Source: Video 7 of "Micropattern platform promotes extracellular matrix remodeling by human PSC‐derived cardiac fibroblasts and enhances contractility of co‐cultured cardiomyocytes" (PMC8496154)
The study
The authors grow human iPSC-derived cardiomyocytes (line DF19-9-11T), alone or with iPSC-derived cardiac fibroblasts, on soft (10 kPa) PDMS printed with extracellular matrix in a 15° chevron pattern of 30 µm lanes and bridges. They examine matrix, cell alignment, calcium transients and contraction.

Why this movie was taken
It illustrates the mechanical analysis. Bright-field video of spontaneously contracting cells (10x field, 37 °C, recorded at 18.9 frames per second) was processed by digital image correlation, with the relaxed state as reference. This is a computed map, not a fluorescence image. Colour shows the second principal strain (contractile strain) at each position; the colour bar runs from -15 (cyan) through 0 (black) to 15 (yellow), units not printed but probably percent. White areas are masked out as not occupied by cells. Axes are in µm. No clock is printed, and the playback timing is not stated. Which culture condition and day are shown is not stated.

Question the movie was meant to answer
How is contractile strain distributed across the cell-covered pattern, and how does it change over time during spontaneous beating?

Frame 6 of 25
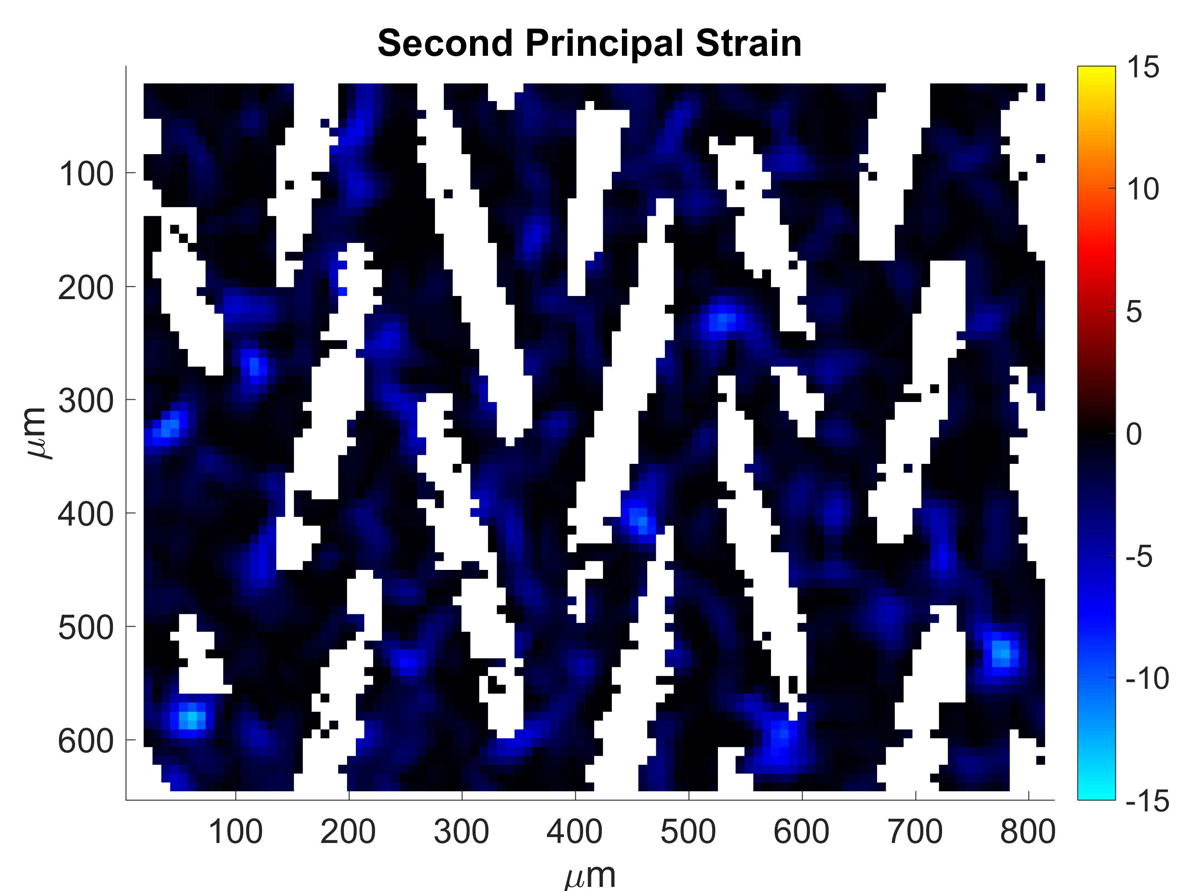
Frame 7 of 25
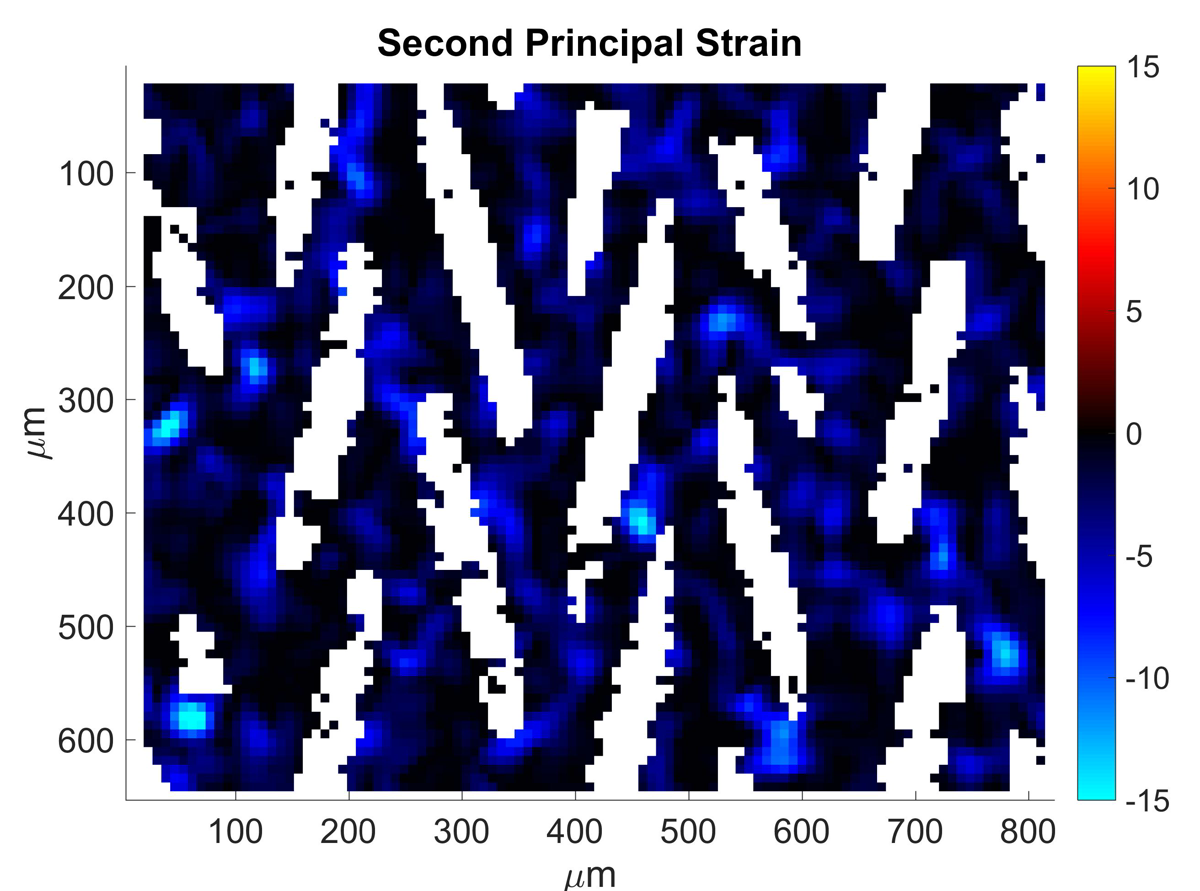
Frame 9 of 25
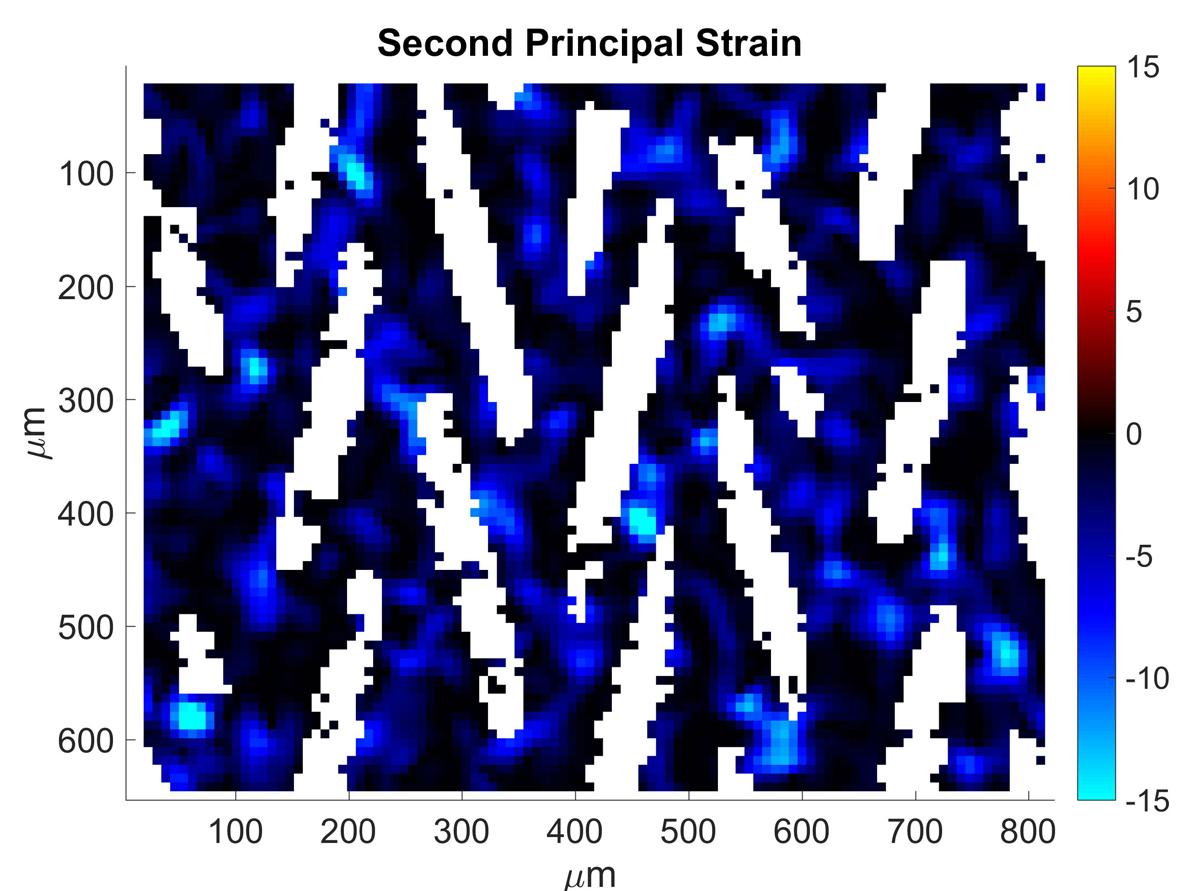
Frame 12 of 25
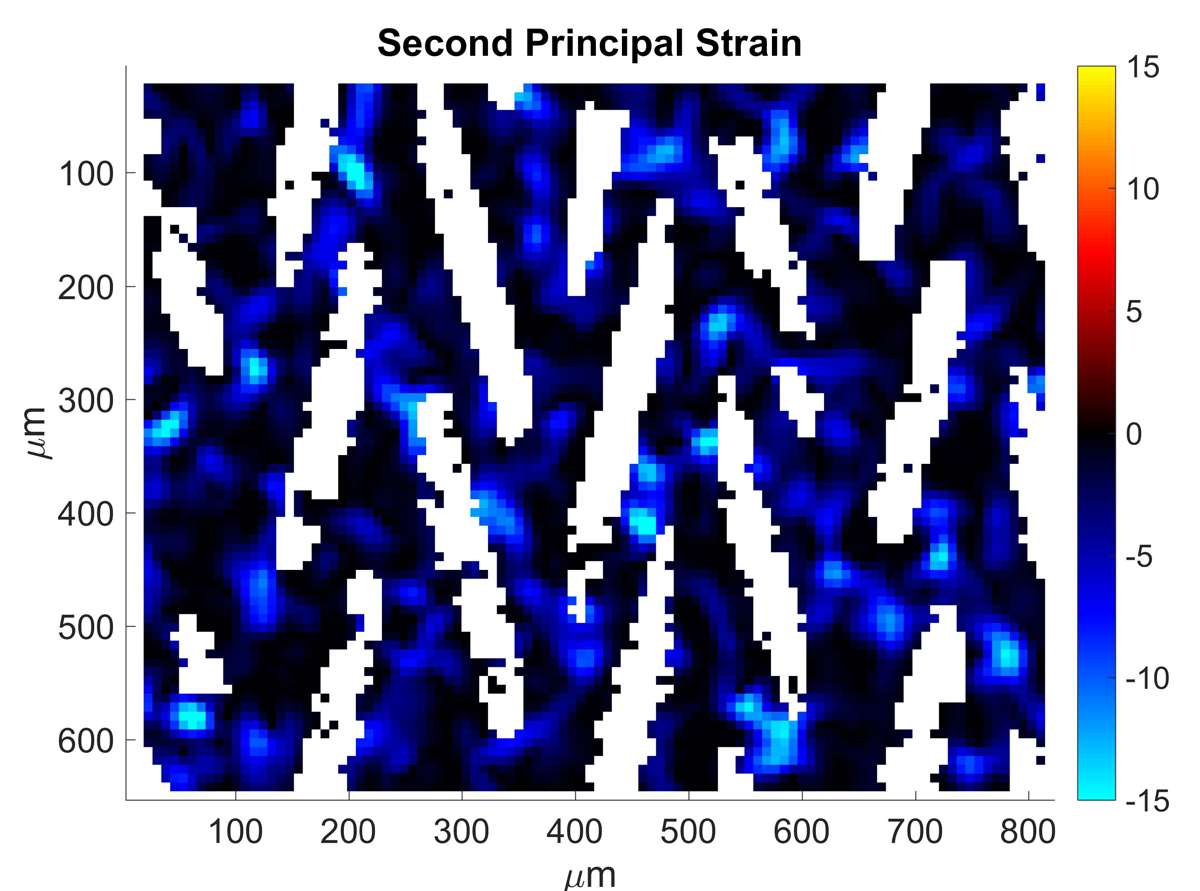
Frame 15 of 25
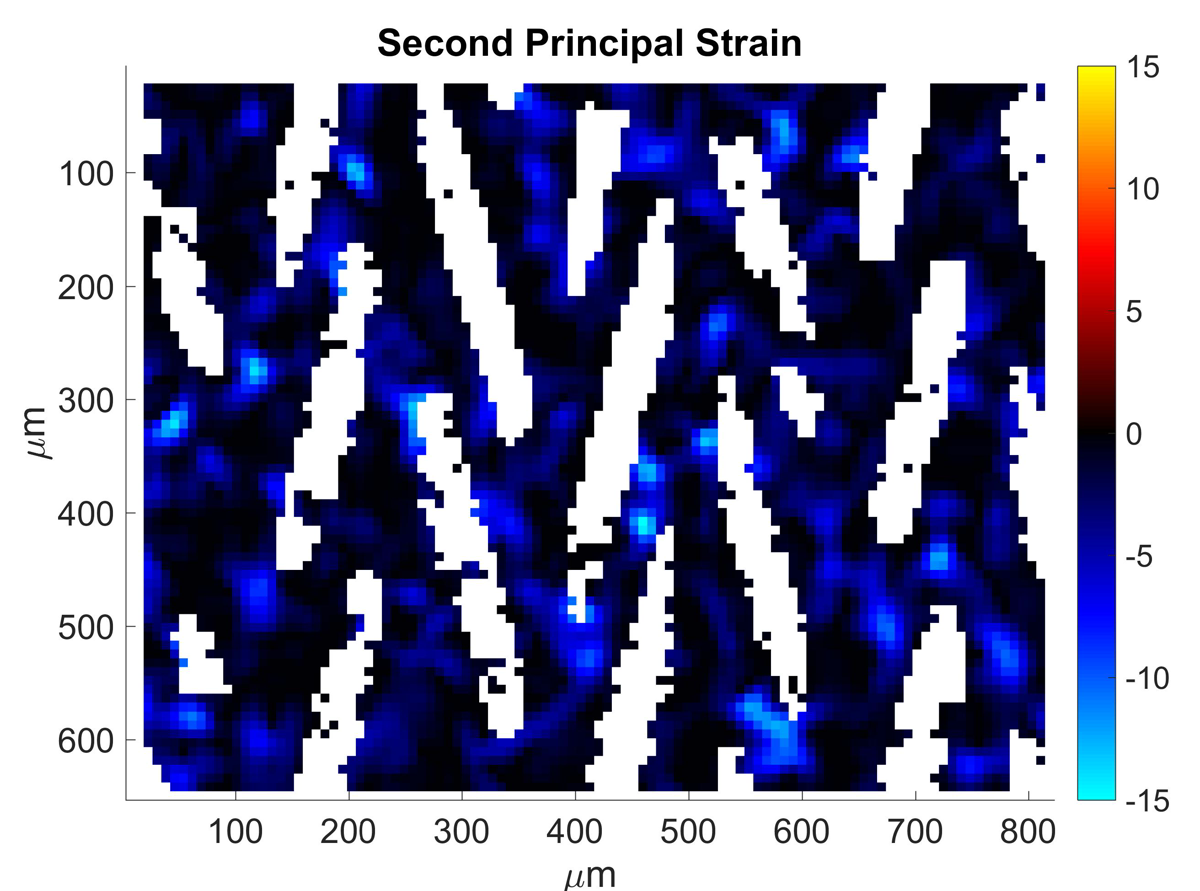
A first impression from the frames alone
Relaxation does not retrace contraction: many first-on sites are first-off, and late-on sites linger. Seen: the foci that stand out at onset (frame 6: left edge, lower left, upper centre, far lower right) are among those much reduced by frames 16-17. The upper-right site beside a gap gains late (frames 10-13) and is still clear at frames 18-20. The map at a given overall strain therefore differs between the rising and falling phases. The match is imperfect: the late site at the central gap tip eases by frame 16, and the lower central focus is early but persistent. Inference: part of the heterogeneity may be a local time offset or difference in active-state duration, and not only strength. Early cells could also yield to later neighbours.

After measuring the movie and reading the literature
Heart cell sheet relaxes differently than it contracts
In the one filmed beat of one patterned sheet of human stem-cell heart cells, relaxation does not reverse the pattern of contraction: some spots shorten late and let go late, although spots that start first are only slightly more likely to relax first.

This rests on one beat in one field. Whether the order repeats from beat to beat cannot be tested, and no calcium or voltage signal exists, so cause is inference.

What is seen: the patterned sheet does not relax along the path by which it contracted. Mean contractile strain climbs steeply over about two frames, peaks near 2.8% and falls over about six. Frames of equal mean strain carry different maps: frame 6 against frame 17 correlates at 0.59, while neighbouring frames correlate at 0.96 or better.

Video 6 proved to be the raw film of the same field and apparently the same beat, about one frame offset. I recomputed strain with a different algorithm. Its peak map agrees only moderately with the authors' (0.66), but the loop reappears (0.58 at matched strain), and site timings agree at rho about 0.75. A post-beat reference leaves it in place; drift is small. So 2 of 2 analyses of 1 beat show it. It is modest: one shared time course explains 96% of the variance, the second mode under 3%.

The reader's specific rule is weaker. Seven of the 17 earliest foci are in the first-off quarter and 8 of the 17 latest in the last-off quarter, about 4 being expected. Over 65 foci rho is 0.37, but it is not significant away from mask edges (39 foci) or among the strongest (20 foci, 0.09). The named early foci relax near the median time. A few places do linger, most clearly the upper-right gap (half-on 8.4, half-off 19.4); most named lower-right bands are ordinary.

Why is untested. The authors' conduction velocity, 10-15 cm/s, would cross this field in under 10 ms, while half-rise times spread by about 100 ms and half-decay by about 240 ms, if maps keep the camera rate. Regional averages differ by less than a frame, so the differences are local. Some late points are stretched first (14.5% against 0.3% of early ones) and some early-off points are stretched during the fall (21.7% against none). Against this, groups came from the same curves, most points show no stretch, and late points lie farther from early ones than mid-timed points do. Local kinetics with some neighbour pulling remains the best account, not a demonstrated one.

In the parts I checked, the paper reports only peak and averaged strain; Figs S1-S8 were not opened. The nearest work, PMC7511828, already shows different spatial plans for contraction and relaxation in iPSC-cardiomyocyte sheets and suggests passive stretch. What is left is a matched-strain map on this pattern: a modest new case of a known kind.

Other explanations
1. DIC artefact (reference, noise, mask edge, saturation). Against: the loop survives another algorithm and a post-beat reference; saturation at most 0.42%; timings agree at rho about 0.75. For: both analyses use the same images; peak maps agree only at r=0.66; extreme late sites such as (192,180) µm lie one grid step from the mask; some site timings differ between methods. As the whole explanation 0.08; for some individual extreme sites likely.

2. Conduction delay or a uniform local time shift. For: positive on-off correlation, 0.34-0.45 over points, and no on-duration relation at foci (-0.11), as a pure shift would give. Against: published conduction is over ten times too fast; rho is only 0.09 at strong foci; off-times spread about twice as widely as on-times. 0.10.

3. Incomplete relaxation, creep or drift. For: mean is still 0.50 at f25 against 0.2 at rest; site (388,315) keeps about 40-70%. Against: the loop persists with the post-beat reference; global shift at most about 0.2 px against 1.1 px peak rms displacement. Contributes to the tail; as main cause 0.1.

4. Focus change or debris motion. For: the sharpness index rises about 5% during contraction and brightness flickers by about 6%; rounded debris sits on the tissue. Against: raw crops show no obvious blur. 0.07.

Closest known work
Nearest: PMC7511828 (opened at passages). Spontaneously beating hiPSC-CM sheets: contraction order does not follow electrical order, relaxation motion is greatest at the centre and spreads outward, and passive stretch and varying calcium stores/uptake are suggested. Same: relaxation has a different spatial plan from contraction, with the same candidate causes. Left as new here: a matched-mean-strain comparison of local strain maps on a chevron pattern, in one beat.

PMC13492994 (opened at passages): per-location strain-peak asynchrony, synchrony index and waveform distance in hiPSC-CM microbundles. Differs: 3D bundles; no matched-strain rise/fall map in the passages read.

PMC12141862 (opened at passages): same platform and DIC; regional amplitude heterogeneity at peak and field-averaged kinetics, about 50 ms resolution. No per-site timing in the passages read.

PMC13574337 (opened at passages): sarcomere tug-of-war in single iPSC-CMs, largely stochastic between beats. Same mechanism family, smaller scale.

PMC9127198 (opened at passages): same platform; contractile strain amplitude and rate.

PMC10965069 (seen in search only): subdomain deformation tracking tool.

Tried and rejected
- First-on = first-off as a general rule: 7 of 17 earliest foci; rho 0.09 at strong foci and 0.23 (p=0.17) in the interior.
- Late sites last longer: not seen, on-duration rho -0.11 at foci.
- Reference-frame artefact: loop persists with a post-beat reference.
- Saturation: at most 0.42% of pixels.
- Drift or focus: at most about 0.2 px shift; sharpness changes about 5%.
- Conduction delay: over tenfold too fast.
- Regional wave: octants differ by less than one frame.
- Late sites closest to early sites, as simple tug-of-war would predict: opposite, 22 vs 16 µm.
- Beat-to-beat repeat: not testable, one beat.

